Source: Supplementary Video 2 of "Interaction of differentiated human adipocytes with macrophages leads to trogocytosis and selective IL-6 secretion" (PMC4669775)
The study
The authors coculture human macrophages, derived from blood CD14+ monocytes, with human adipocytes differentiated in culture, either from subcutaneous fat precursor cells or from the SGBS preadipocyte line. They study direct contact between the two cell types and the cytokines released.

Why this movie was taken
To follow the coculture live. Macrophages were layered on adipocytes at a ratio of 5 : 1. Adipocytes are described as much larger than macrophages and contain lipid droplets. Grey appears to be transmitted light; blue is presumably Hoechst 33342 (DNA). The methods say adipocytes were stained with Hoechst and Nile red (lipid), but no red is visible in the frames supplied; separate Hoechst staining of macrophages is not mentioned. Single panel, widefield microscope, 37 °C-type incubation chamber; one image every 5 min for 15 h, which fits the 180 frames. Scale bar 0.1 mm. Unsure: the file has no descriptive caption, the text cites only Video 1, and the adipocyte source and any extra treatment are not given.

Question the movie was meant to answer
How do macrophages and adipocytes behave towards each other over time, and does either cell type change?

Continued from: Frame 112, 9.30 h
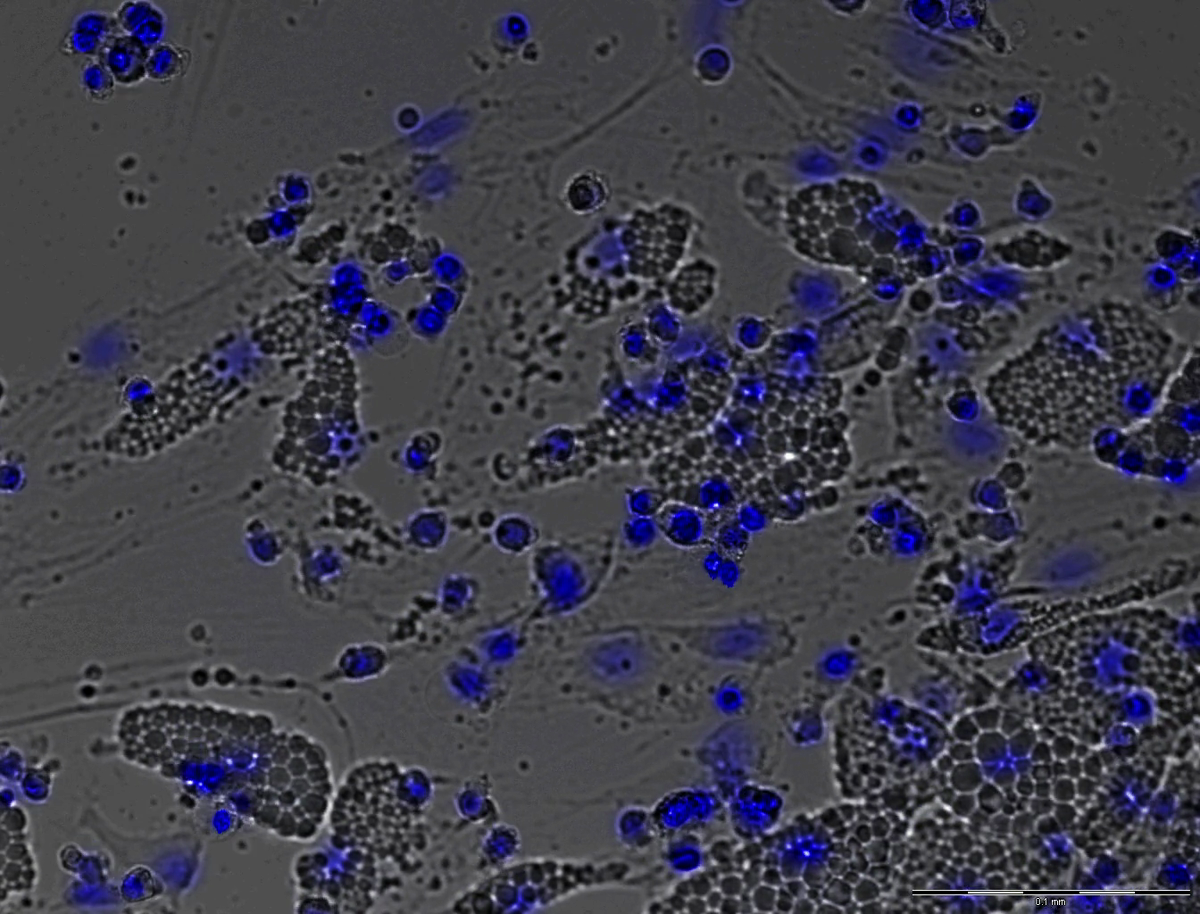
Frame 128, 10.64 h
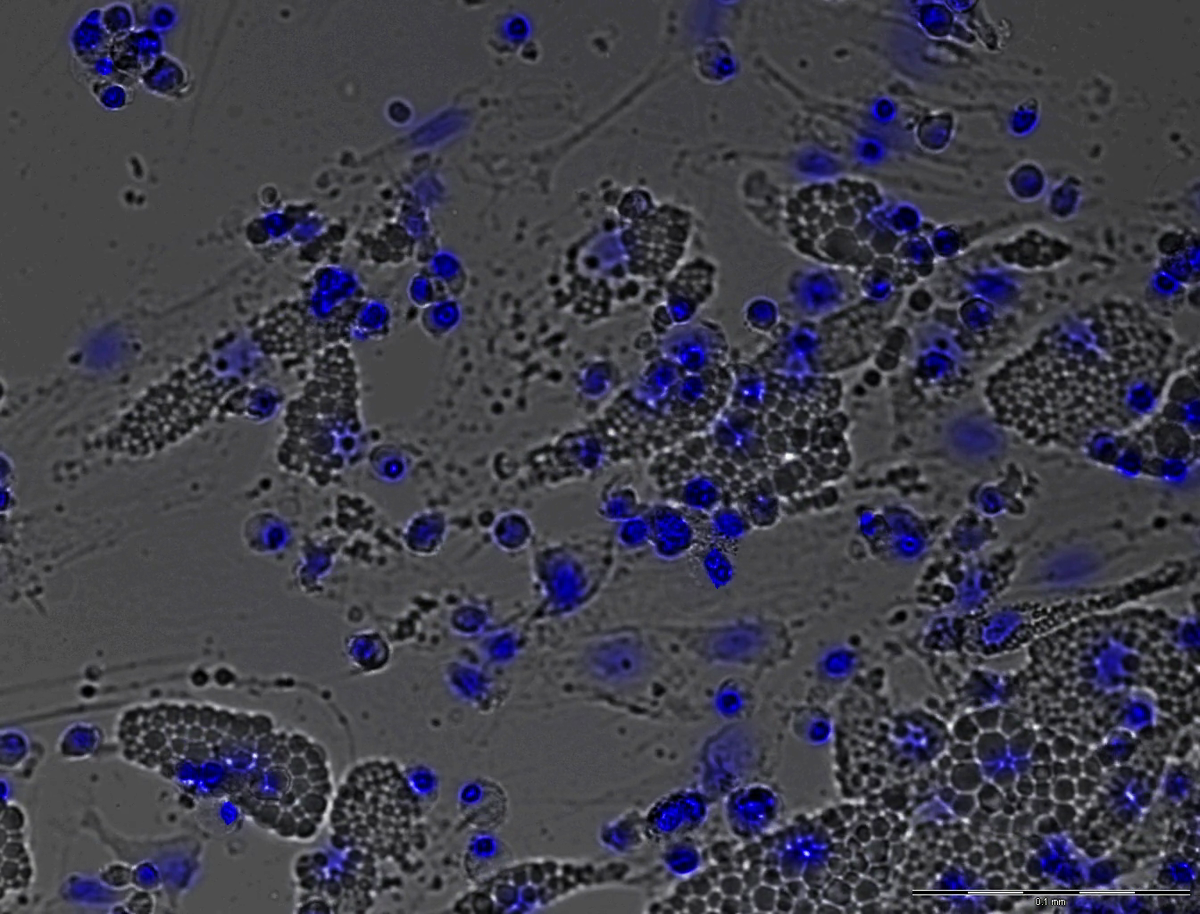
Macrophages regroup on the central adipocyte, so the separation I described at 9.30 h was temporary. They rearrange along its upper-left margin, then draw into a tight column over the droplets by 10.22 h. By 10.64 h a thin, rounded rim about 25 µm wide surrounds part of this group. It could be a spread lamella, or a macrophage swelling like the one in the lower open area; the diffuse Hoechst within it probably includes an underlying precursor-like nucleus, and fusion is not shown. The droplets beneath stay packed.

Beside the left adipocyte, another macrophage stops moving, and its nucleus becomes compact and much brighter by 10.64 h inside a pale halo. It has probably died or is dying.

Other contacts turn over by short crawls. A granular macrophage beside a small adipocyte moves about 15–20 µm onto it, mostly after 10.22 h, and another reaches a precursor-like cell between 9.72 and 9.97 h, so lipid is not required for contact.

Below the central adipocyte, the two intensely stained bodies close into one mottled mass by 9.55 h. This fits fragments of one dying cell or two tightly adherent cells. It is neither dispersed nor visibly engulfed over the next hour, so any clearance is slow.

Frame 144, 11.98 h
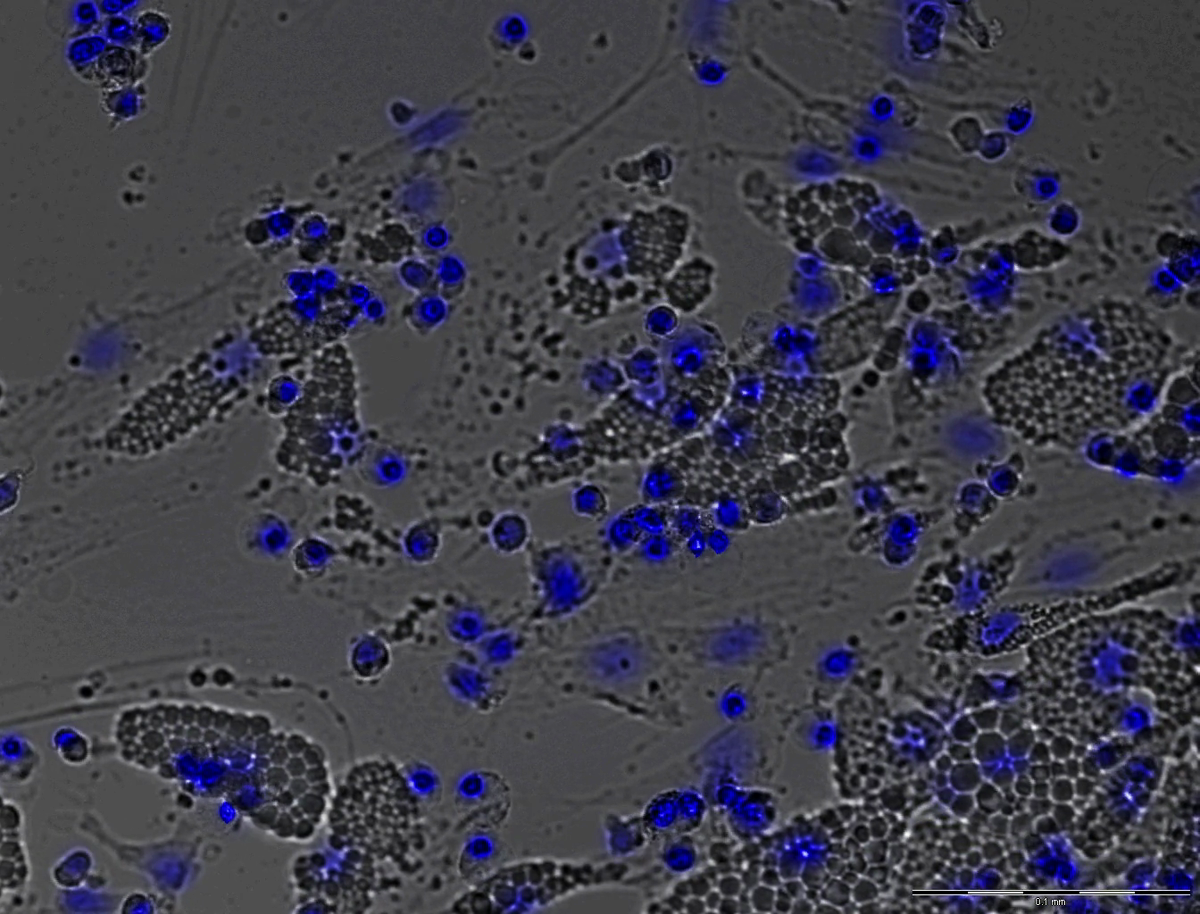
Some macrophages keep visiting fat cells without visibly stripping their lipid, while another apparently dies in place. At the central adipocyte's upper margin, a round macrophage develops an off-centre nucleus and a pale side. Around 11.5–11.7 h its nucleus shrinks to about half its area and brightens, while the cytoplasm becomes a thin, empty-looking sphere that fades beside it. This sequence fits lytic death better than spreading, although no death marker is present, and its cause is unknown.

Another macrophage climbs onto the small droplet lobe above the central adipocyte by 10.89 h, stays until at least 11.73 h, and is a smooth, rounded cell off its lower edge by 11.98 h. The lobe remains packed, so nearly an hour of contact caused no obvious droplet loss. Above it, a granular macrophage crawls about 15 µm off the same adipocyte; its dark inclusions could be ingested lipid, but nothing identifies them.

On the central adipocyte, the column loosens, exposing a pale nucleus between droplets, probably the adipocyte's own. The thin rim persists around one nucleus after its neighbours shift, so it belongs to a single flattened or swollen cell rather than to the group.

Below, the mottled mass becomes two bodies again by 10.89 h and is drawn against the pile, still without visible engulfment.

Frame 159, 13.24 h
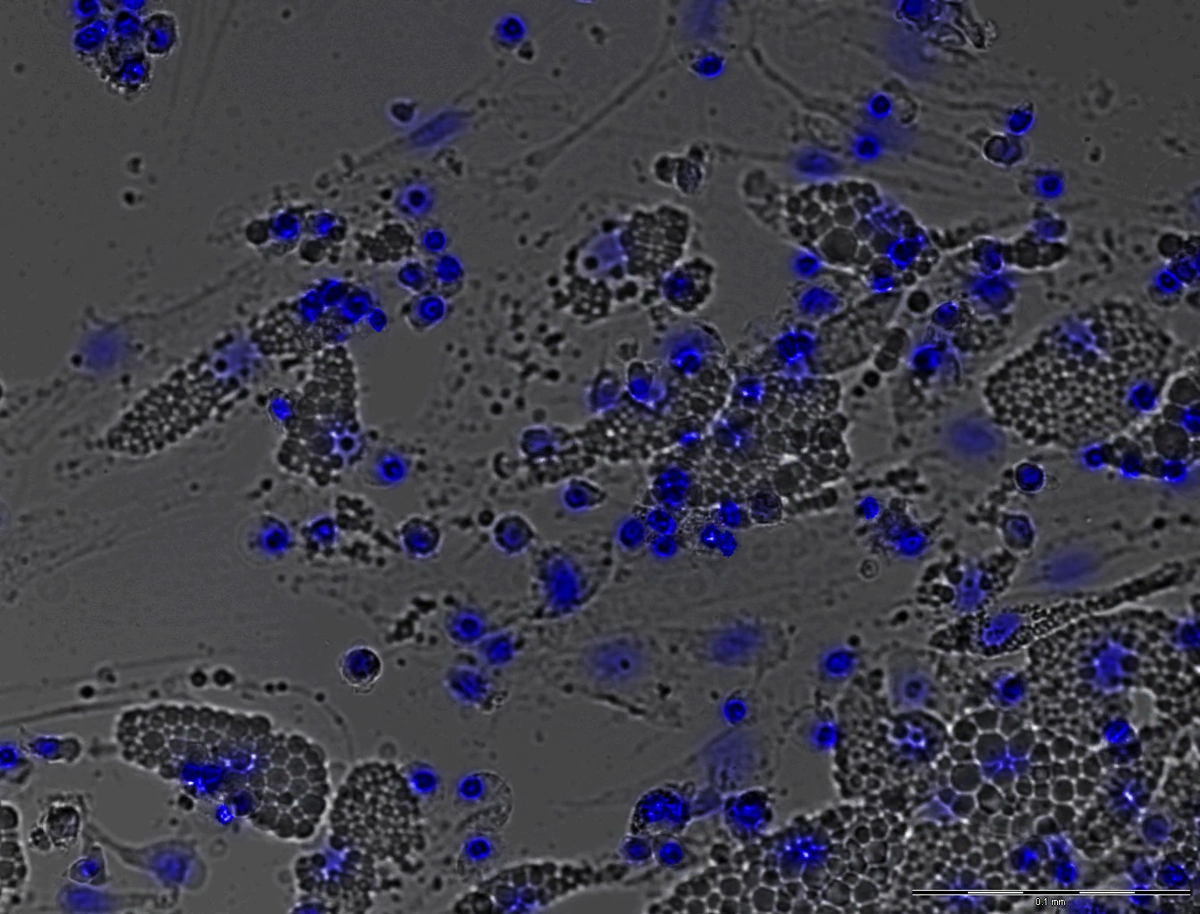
Macrophages are revisiting lipid they had left, so contact with a fat cell looks like repeated sampling. The smooth, rounded cell off the small droplet lobe above the central adipocyte ruffles by 12.23 h, reaches the lobe's lower edge around 12.57 h, and lies over its droplets from 12.82 h. It is probably the same macrophage returning; the lobe stays packed. Another rounded macrophage shifts about 10 µm onto a small droplet patch between the left and central adipocytes by 12.23 h and stays, perhaps because adhesion there outweighs traction.

Below the central adipocyte, the pile rearranges partly over the fat cell's edge. The two intensely stained bodies stay close within it, so clearance is still not visible.

In the large adipocyte mass, a small clear gap is evident by 13.24 h beside a stained cell. Droplets may have been pushed aside or the cell margin may have retracted; one gap does not show lipid uptake. Elsewhere the adipocytes remain packed.

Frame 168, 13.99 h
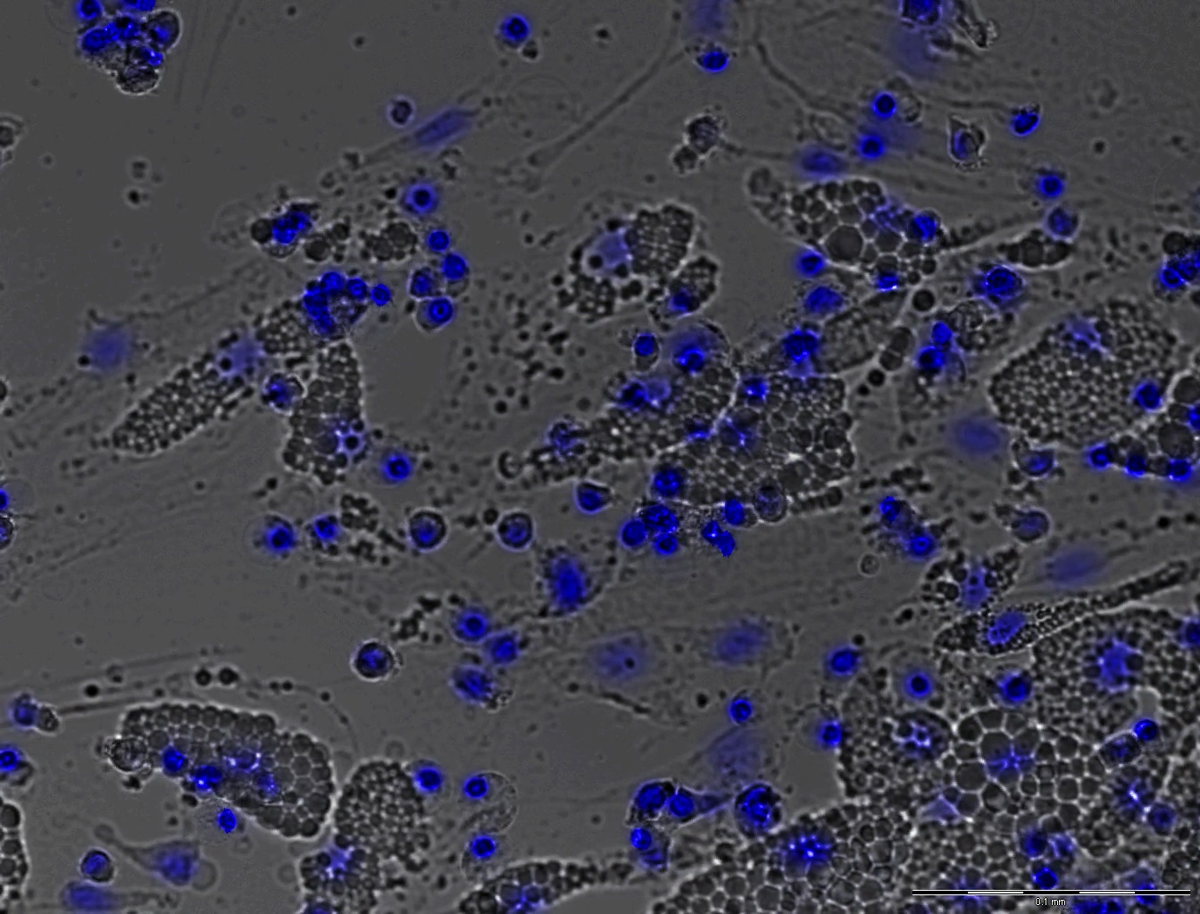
Some macrophages are still mobile at 14 h, boarding and crossing fat cells, but the population has slowed sharply. Only about one tracked nucleus in seven now moves more than 1.8 µm in five minutes, against nearly half at 1–3 h, so contact is turning over much less. Maturation, crowding, cell damage or death could each contribute.

Near the lower-left adipocyte, a granular macrophage crosses roughly 25–30 µm of open dish by 13.41 h. It apparently reaches the fat cell's lower margin by 13.49 h, then works along it more slowly to the left tip, probably because adhesion to the adipocyte replaces free crawling. Beside that margin, a compact, intensely stained nucleus with a pale, thin halo stays almost still, as expected of a dead or dying cell.

The macrophage on the small droplet lobe above the central adipocyte slips to its lower edge by 13.41 h and stays there; the lobe it covered remains packed. At the upper adipocyte, another moves about 10 µm from within the droplet field to the right-hand rim, mainly after 13.58 h.

On the central adipocyte, one cell rounds up outside the upper margin while another shifts over the droplets, briefly exposing the pale nucleus. The gap in the large adipocyte mass persists without visibly spreading into wider lipid loss.

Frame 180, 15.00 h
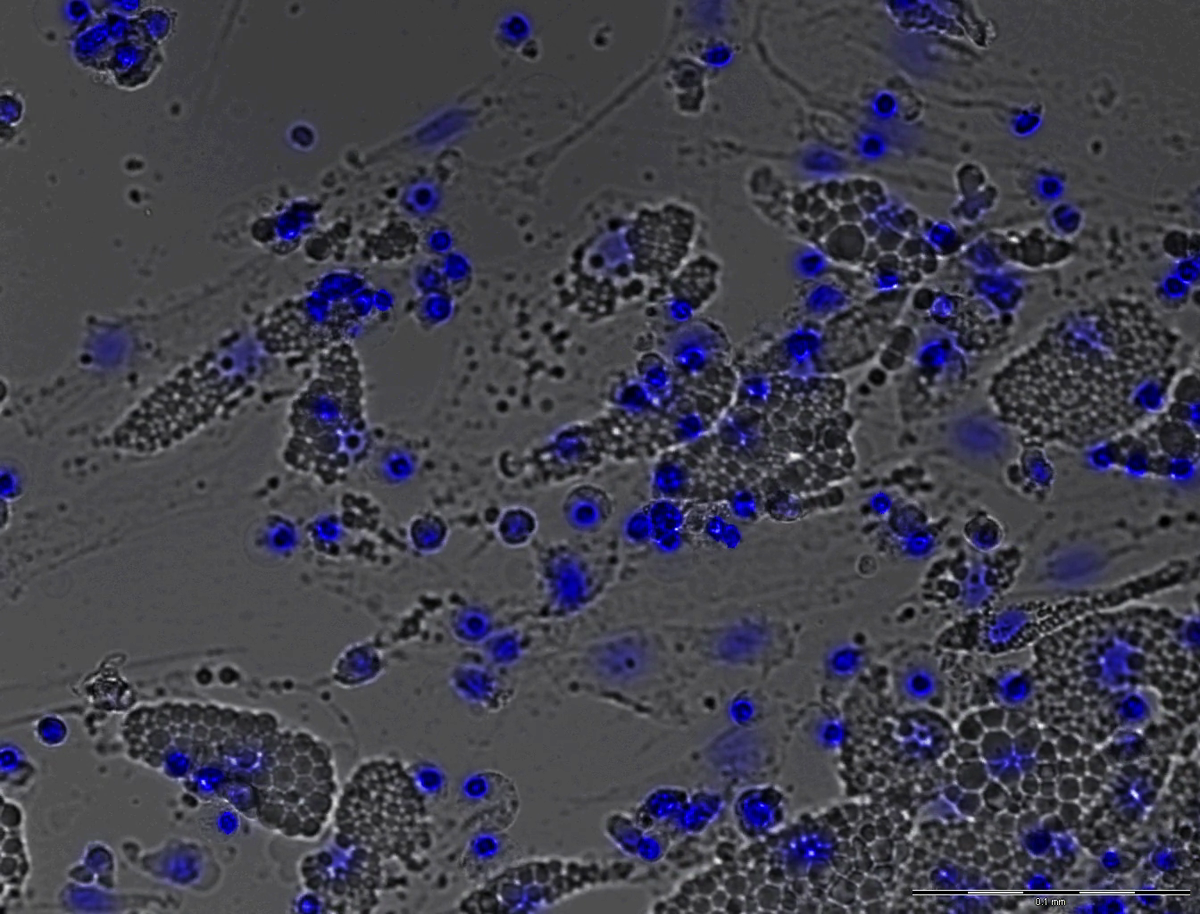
Macrophages end the recording much less mobile, with no consistent attraction to fat. One still crawls about 15 µm from the notch of the left adipocyte into its droplet field, and a round cell steadily covers roughly 35 µm of open dish. Below the central adipocyte, by contrast, an angular macrophage becomes a round, pale, thin-rimmed cell with an off-centre nucleus by 14.16 h and then hardly moves. Its nucleus keeps brightening, so swelling and death now fit better than a spreading lamella, though no marker confirms this.

The macrophage on the small droplet lobe has apparently compacted into a stained cell at its lower edge by 14.33 h, leaving packed droplets; it may be dying too. The gap in the large adipocyte mass is no longer distinct where a stained cell now lies, so displacement or covering explains it better than lasting lipid loss.

Over 15 hours, macrophages repeatedly sample adipocytes and each other through reversible adhesion, then slow, and several end as immobile cells with compact or bright nuclei. Most droplet fields persist, but exchanged cytokines, slow lipolysis or small-scale lipid uptake would be invisible here.

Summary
Macrophages survey this culture by crawling, probing and adhering reversibly, while adipocytes act as large, mostly stationary, lipid-packed substrates. At 0.00 h, scattered, irregular macrophages already touched some fat cells. They became mobile by about 0.6 h and gathered into groups, often around strongly Hoechst-stained cells, by 2.35–5.28 h. From about 5.7 h more boarded the central adipocyte. They left by 6.79 h and returned by 8.30 h, and several were again on its droplets at 15.00 h. Contact was therefore repeated sampling, probably driven by actin protrusion and actomyosin contraction, with chemoattraction untested. Movement then declined: the median shift of tracked nuclei fell from about 1.4 µm per five minutes at 1–3 h to 0.4 µm after 12 h. From about 8 h several macrophages abruptly became pale, thin-rimmed and stationary with bright, off-centre nuclei, probably by dying. The upper-left group and the pile below the central adipocyte rearranged but occupied much the same sites throughout. Two intensely stained bodies entered that pile around 7.5 h; neither clearance nor engulfment was shown. Most adipocytes kept packed droplets for 15 h. The early change from bright to dark droplets reflects focus, not lipolysis.

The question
The movie answers partly. The clearest result is dynamic, reversible contact: compare the central adipocyte's upper margin, sparsely occupied at 5.28 h, crowded at 9.30 h and still occupied at 15.00 h. Macrophages also contacted each other, stained cells and precursor-like cells, and some crawled away from fat, so selective attraction is not established. Macrophages changed most: they gained nuclear Hoechst, rounded up, slowed, and in some cases probably died. Some lipid-free precursor-like cells contracted, while most adipocytes changed little. At 15.00 h the upper adipocyte seems to have fewer, larger visible droplets, but overlying cells and focus limit that reading. Engulfment, lipid transfer and cytokine release are not shown, death has no marker, and neither cell type is shown alone for comparison. In the companion recording, from another field, an adipocyte among macrophages rounds up, so the stability seen here may not be general.

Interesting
First, few macrophage nuclei are labelled at 0.00 h, but most are by 2.35 h. Total Hoechst signal still rises by about a third between 1 and 4 h, after the main focus change, then levels off, so focus alone does not explain it. The dye may pass from preloaded adipocytes or dying cells, or remain free in the medium. Separate prelabelling and dye-conditioned medium would test the source.

Second, the probable deaths occur in place and suddenly. At the central adipocyte's upper margin, around 11.5–11.7 h, a nucleus shrinks to about half its area beside a swelling, fading sphere. Swelling and nuclear condensation accompany lytic death in mouse macrophages (PMC6294780), but apoptosis ending in lysis could look similar. Contact with fat, culture stress, dye or light could be responsible; Hoechst and its near-ultraviolet excitation can each harm cells, depending on dose (PMC11468280). Macrophage-only, unstained and low-light controls, with membrane-integrity and caspase reporters, would separate these.

Third, a flat precursor-like cell below the central adipocyte's tip contracts: its nuclear area falls from about 340 µm² at 3.3 h to 120 µm² at 8.3 h as it brightens. The contraction is fairly certain, because its edges draw in too; focus may exaggerate the numbers. Macrophage contact, secreted factors or light damage could cause it, and a precursor-only dish under the same illumination would help.

